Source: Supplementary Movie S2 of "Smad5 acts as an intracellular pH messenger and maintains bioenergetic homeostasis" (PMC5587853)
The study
Smad5 is known as a downstream component of BMP signalling. The authors tag it with GFP in human embryonic kidney (HEK293) cells, change the cells' surroundings (temperature, extracellular pH, osmolarity) and follow where the protein is in the cell.

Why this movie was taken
It is the live recording for the basic extracellular pH condition. HEK293 cells carrying a GFP-Smad5 transgene were cultured at 37 °C and then placed in basic conditions for filming; the text cites this movie alongside treatment with 2 mM sodium hydroxide at 37 °C. Green is GFP-Smad5, so brightness shows where the tagged protein is; there is no separate nuclear marker. Single panel, one field of many cells. 25 frames; the printed clock runs from 00:00 to 04:24, most likely minutes:seconds, so about 11 s per frame. When the base was added relative to 00:00 is not stated. No scale bar.

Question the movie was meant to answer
Does the distribution of GFP-Smad5 within cells change when the medium is made basic, and if so, how and how quickly?

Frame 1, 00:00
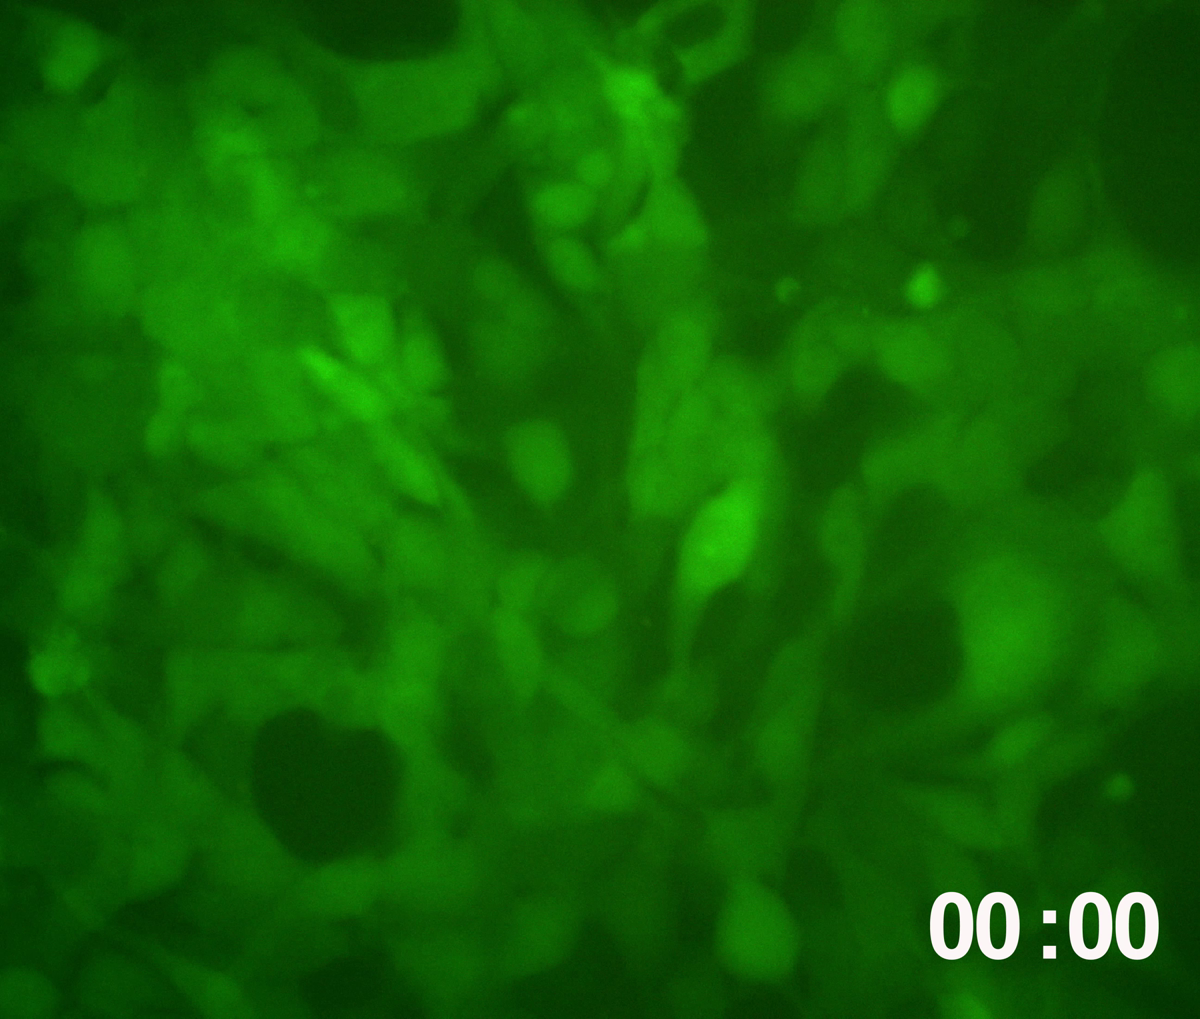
These HEK293 cells, crowded into a patchy sheet with cell-free gaps, carry GFP-Smad5, a signal transducer that works in both cytoplasm and nucleus. From other work, BMP receptors phosphorylate Smad5, which then pairs with Smad4 and moves into the nucleus to regulate genes (PMC11585160). Even without ligand, Smads shuttle through nuclear pores, so their resting distribution reflects the balance of import, export and retention on either side. GFP-Smad5, at roughly 80 kDa, is probably too large to cross the pores quickly by diffusion alone.

The experiment asks whether alkaline medium shifts that balance. In HEK293FT cells, cytosolic pH follows extracellular pH, and charged clusters in Smad5's MH1 domain make its localisation pH-sensitive without BMP signalling (PMC12494554).

At this point GFP-Smad5 fills most cell bodies, and few cells show a clear nuclear boundary. In the bright spindle-shaped cell and in the large cell bordering a gap, the nuclear region is about 1.2 times as bright as nearby cytoplasm once haze is subtracted. That fits an even or mildly nuclear distribution, although the cell centre is also the thickest part and blur adds to it. Bright and dim neighbours probably differ in transgene expression or thickness, so each cell is best compared with itself. Because the time of base addition is unknown, this is a starting point and not necessarily an untreated baseline.

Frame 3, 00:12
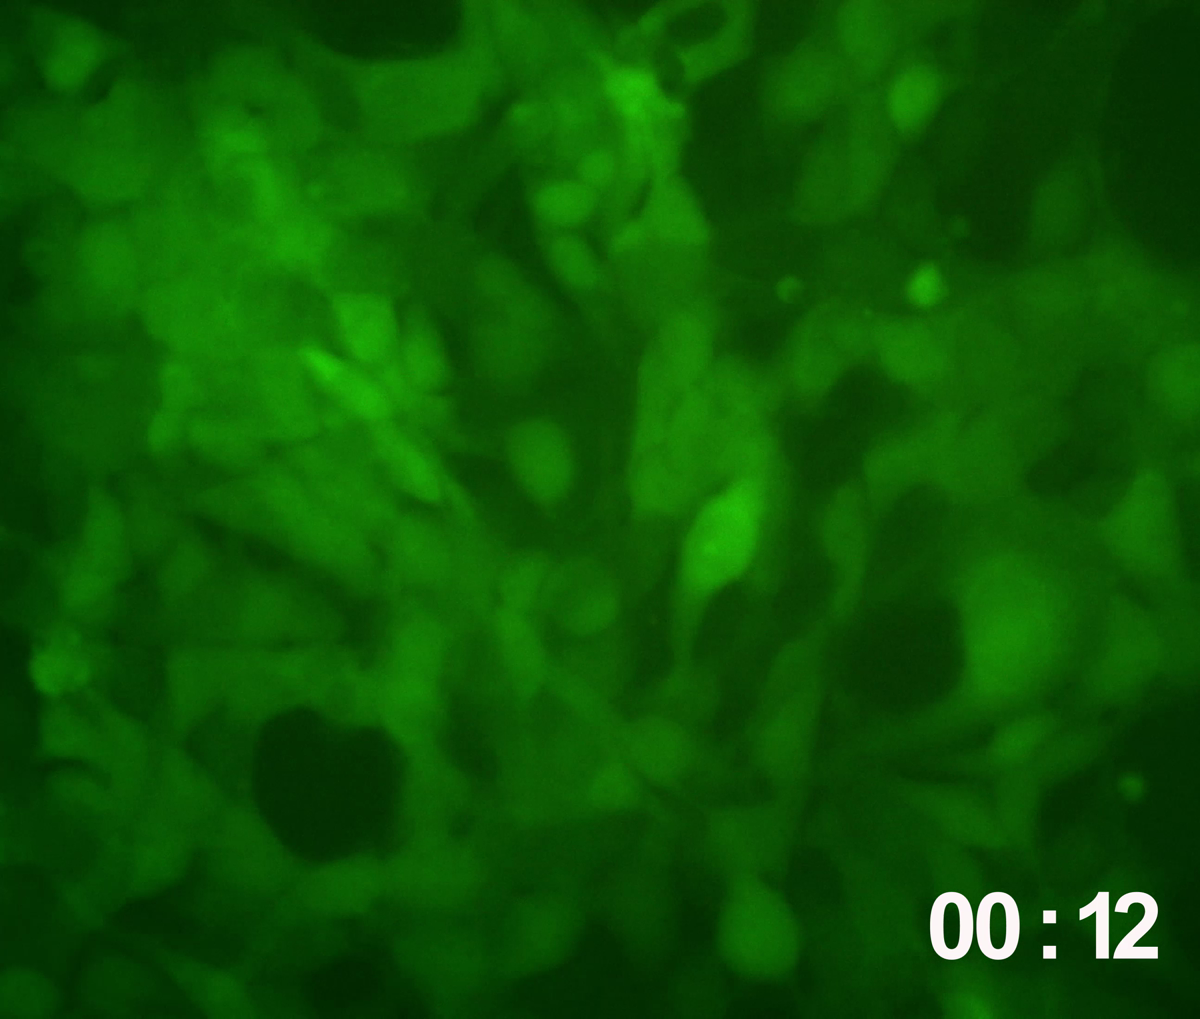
GFP-Smad5 has not visibly redistributed over these first three frames. Individual cells, such as the bright spindle-shaped cell and the isolated oval cell near the middle of the sheet, keep their outlines and their smooth internal signal, with no nucleus newly standing out as dark or bright. The cells also show no obvious rounding or shrinkage.

The dimming is not evidence that cells are losing Smad5, because the cell-free gaps darken by as much; above that background the cells are as bright as before. For the same reason there is no sign of the modest brightening that cytosolic alkalinisation might cause in a GFP of the common, mildly pH-sensitive type.

A stable pattern is expected if import and export are still matched. If base is already present, cytosolic pH may still be adjusting, or transport may be changing too little to see. The printed labels look like a playback code, so they give order and not how long the cells have had to respond.

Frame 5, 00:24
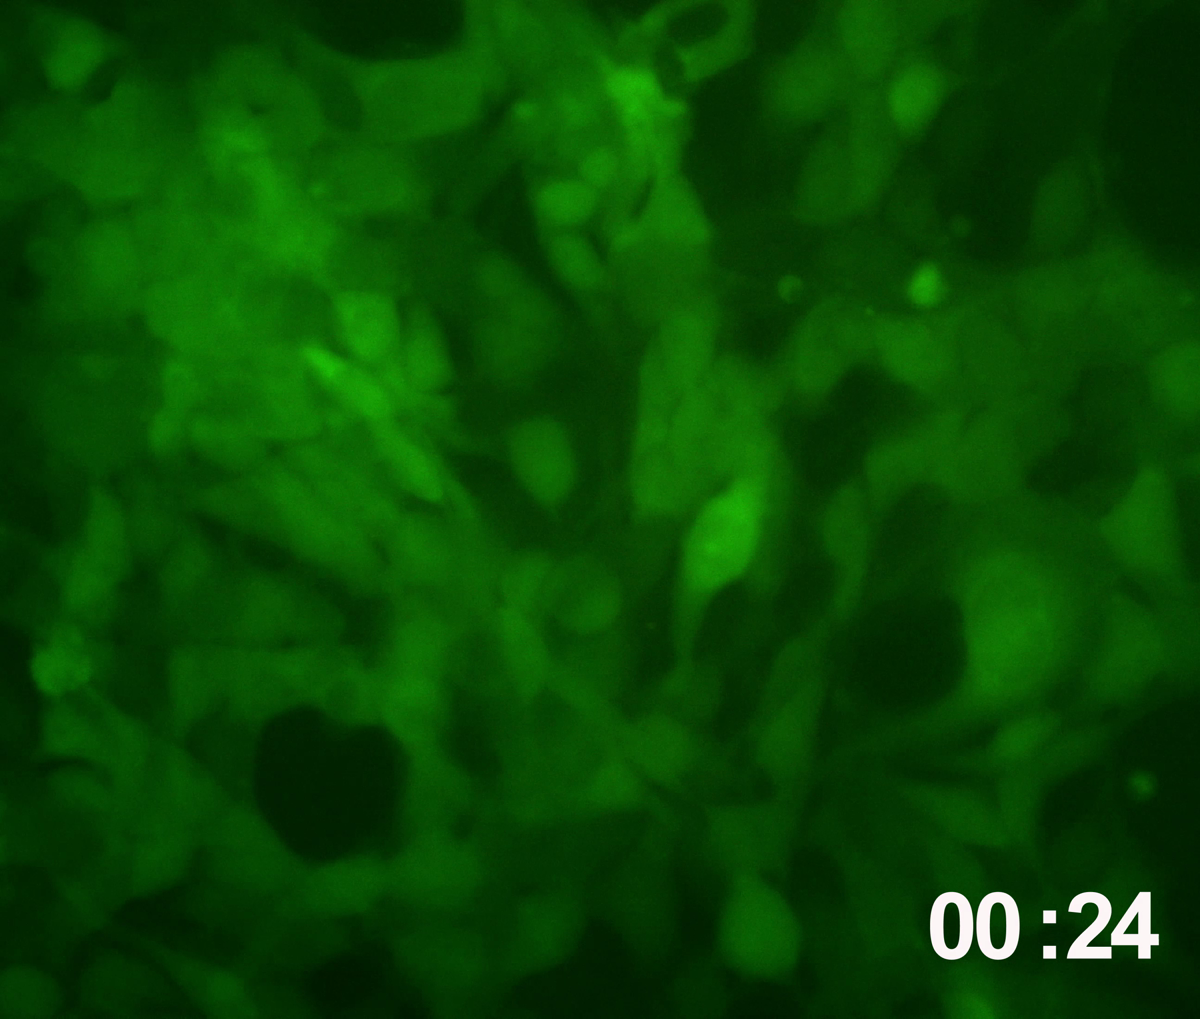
GFP-Smad5 still shows no clear net movement in most cells, but the large cell bordering a gap may have begun to drift. Its nuclear region, about 1.25 times as bright as the neighbouring cytoplasm at the start, is now about 1.15 times as bright, and a very faint curved edge, probably the nuclear boundary, can just be traced. The narrowing comes from a slightly brighter perinuclear cytoplasm, not yet a dimmer nucleus. The bright spindle-shaped cell and the isolated oval cell keep the same broad internal signal, and neither develops a dark nucleus or a bright one inside a dimmer cytoplasm.

The cell-free gaps have darkened further, so clearing haze or a small focus change could explain this first drift at least as well as Smad5 moving.

The cells remain spread, with stable borders, which argues against a large volume change that could concentrate or dilute the protein. An unchanged distribution elsewhere does not mean Smad5 is immobile, since import and export may simply be matched.

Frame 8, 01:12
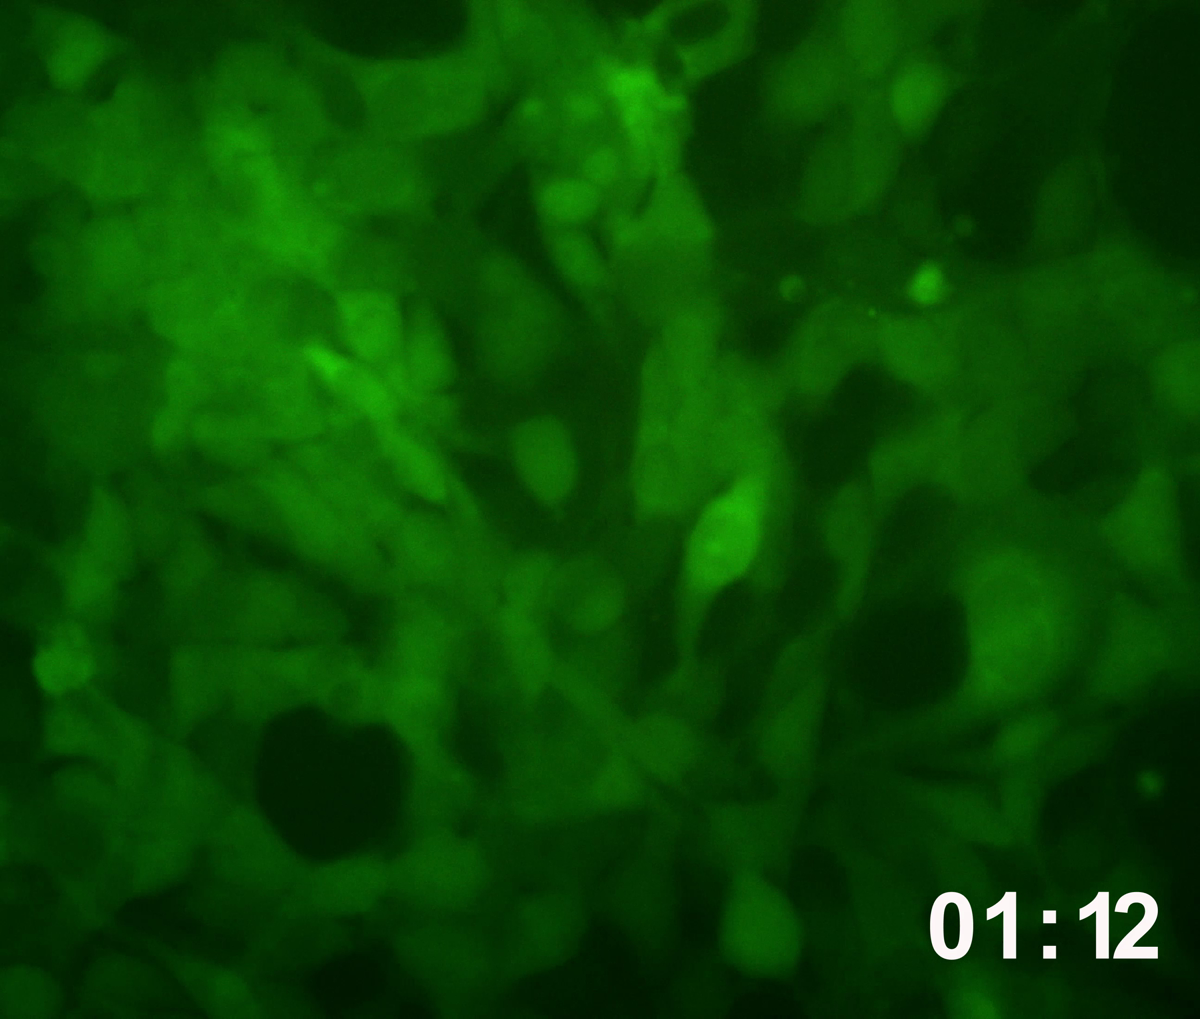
GFP-Smad5 continues a slow drift toward the cytoplasm in the large cell bordering a gap, without a convincing sheet-wide shift. The curved contour in that cell, probably the nuclear edge, is easier to trace by 01:12, and the nuclear region is now less than 1.1 times as bright as the cytoplasm beside it. Most of the change is still a brightening of the perinuclear cytoplasm while the nuclear region holds steady, so it cannot yet be called nuclear loss; slightly clearer focus, which pulls apart regions blurred into each other, could produce it too. The spindle-shaped and isolated oval cells remain almost evenly filled, with neither a clearly emptied nor a clearly filled nucleus.

If this is an early response, import, export or retention has probably begun to drift out of balance in some cells before others. Alkalinisation could do that by changing charge on Smad5 or its binding partners, but the frames do not test this. The cells keep their shapes and attachments, so gross swelling, rounding or lysis is not scrambling the distribution.

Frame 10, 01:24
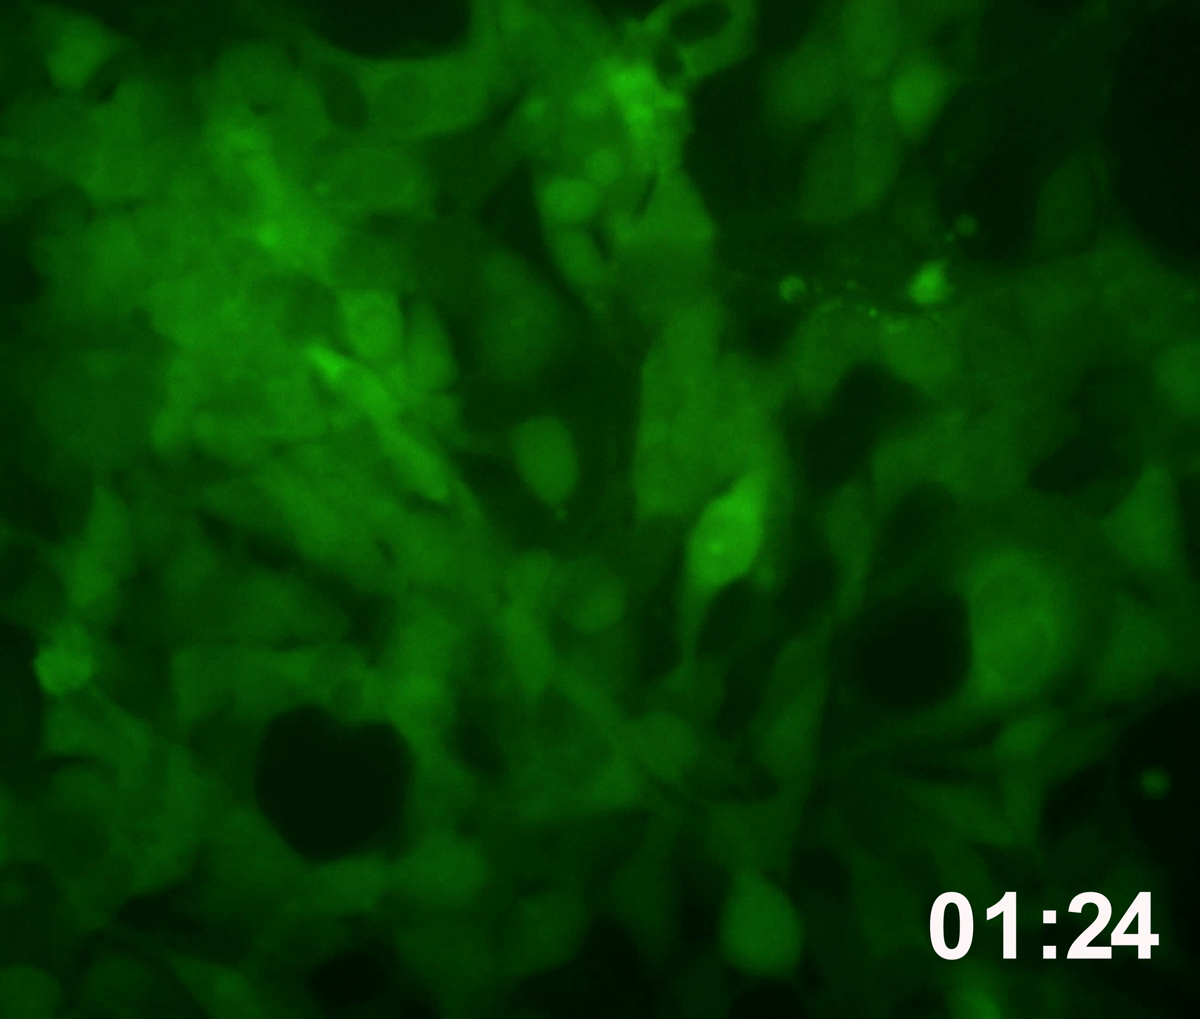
GFP-Smad5 may be starting to leave the nucleus, or to be held back from it, in the large cell bordering a gap. Its nuclear outline is now traceable most of the way round and looks two-lobed, with a brighter notch at its waist and interiors slightly dimmer than the cytoplasm just outside. The nuclear excess seen at the start has gone: both compartments are now about equally bright. Net export slightly exceeding import, or weaker retention in the nucleus, would produce this, but so would a reporter staying put while the view sharpens. Sharper focus is a real concern, because the small fluorescent particles near the rounded body at a cell-free gap also become crisper.

The rest of the sheet does not yet share a clear shift: the spindle-shaped and isolated oval cells stay evenly filled. If the change is real, cells probably differ in how fast their cytosol alkalinises or in their transport capacity. Stable cell outlines still argue against swelling or shrinkage as the cause.

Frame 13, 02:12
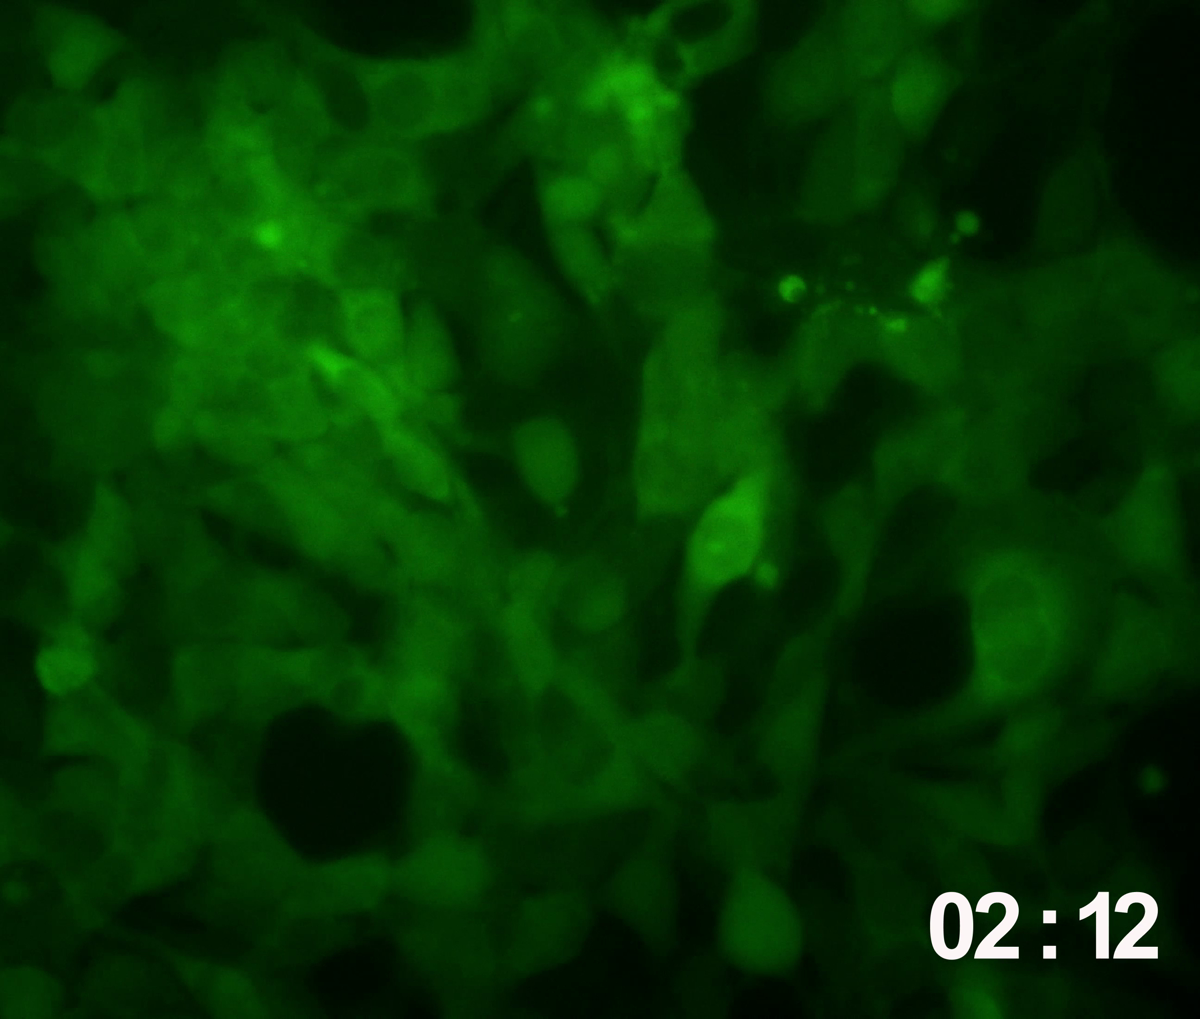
GFP-Smad5 now appears to be tipping toward the cytoplasm in more than one cell. In the large cell bordering a gap, the two-lobed nuclear area is outlined almost completely and is slightly dimmer than the cytoplasm around it, strengthening the earlier hint. The bright spindle-shaped cell, until now evenly filled, also shows a subtly dimmer oval, probably its nucleus, inside a brighter rim. Fainter ovals are emerging in the crowded part of the sheet, while the isolated oval cell remains smooth.

The change builds gradually and the contrast is small, as expected if export slightly outpaces import or nuclear retention weakens, perhaps as the cytosol alkalinises. Focus remains the main rival: debris particles sharpen strongly over this interval. Bright round bodies also appear beside the spindle-shaped cell and within the crowded sheet, and a small one at the tip of the isolated oval cell becomes distinct. They could be blebs, a known sign of stressed cortex, but emerging together with the sharpening debris they may only have come into view. Better focus could likewise reveal an existing nuclear deficit. Cell outlines hold steady, so bulk swelling or shrinkage remains an unlikely cause.

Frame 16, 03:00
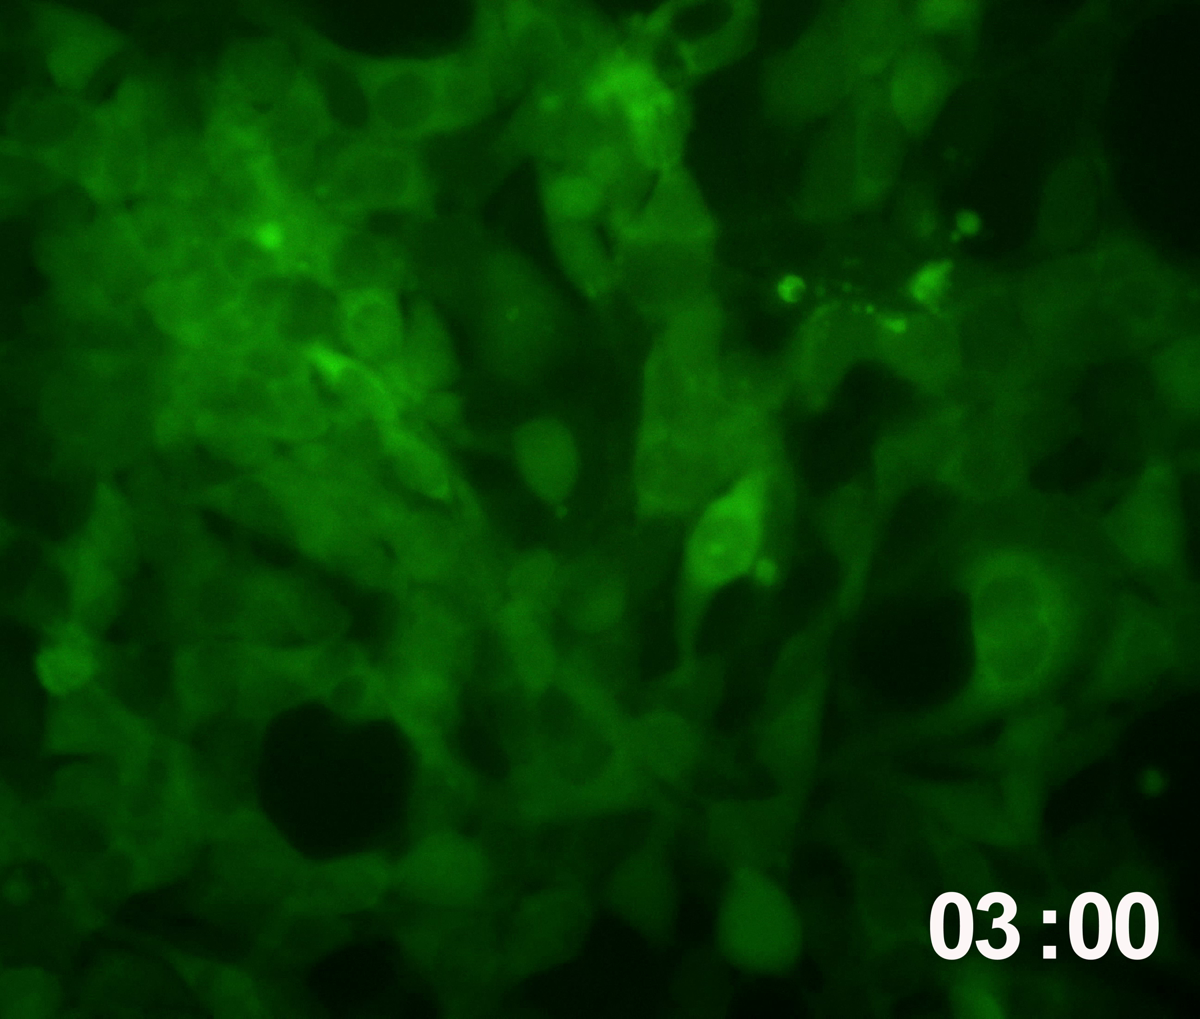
GFP-Smad5 continues to favour the cytoplasm, and the shift is spreading to more cells. In the crowded part of the sheet, several cells now show dimmer ovals, probably nuclei, inside brighter cytoplasm, and one small cell has become a clear ring: its nuclear region began about 1.3 times as bright as its cytoplasm and has now fallen just below it. The large cell bordering a gap keeps its dimmer nuclear area within a brighter perinuclear zone, at about 0.85 of the cytoplasmic level. The spindle-shaped cell moves the same way but lags, with nucleus and cytoplasm now nearly equal, and the isolated oval cell still shows no nuclear exclusion.

The debris particles are about as sharp as before while nuclear contrast grows, so refocusing is now a weaker explanation, though not excluded. A reversal from nuclear excess to nuclear deficit in the same cells, within stable outlines, fits redistribution inside intact cells. Net export or loss of nuclear retention would explain it, probably triggered by cytosolic alkalinisation, but the movie measures neither pH nor transport.

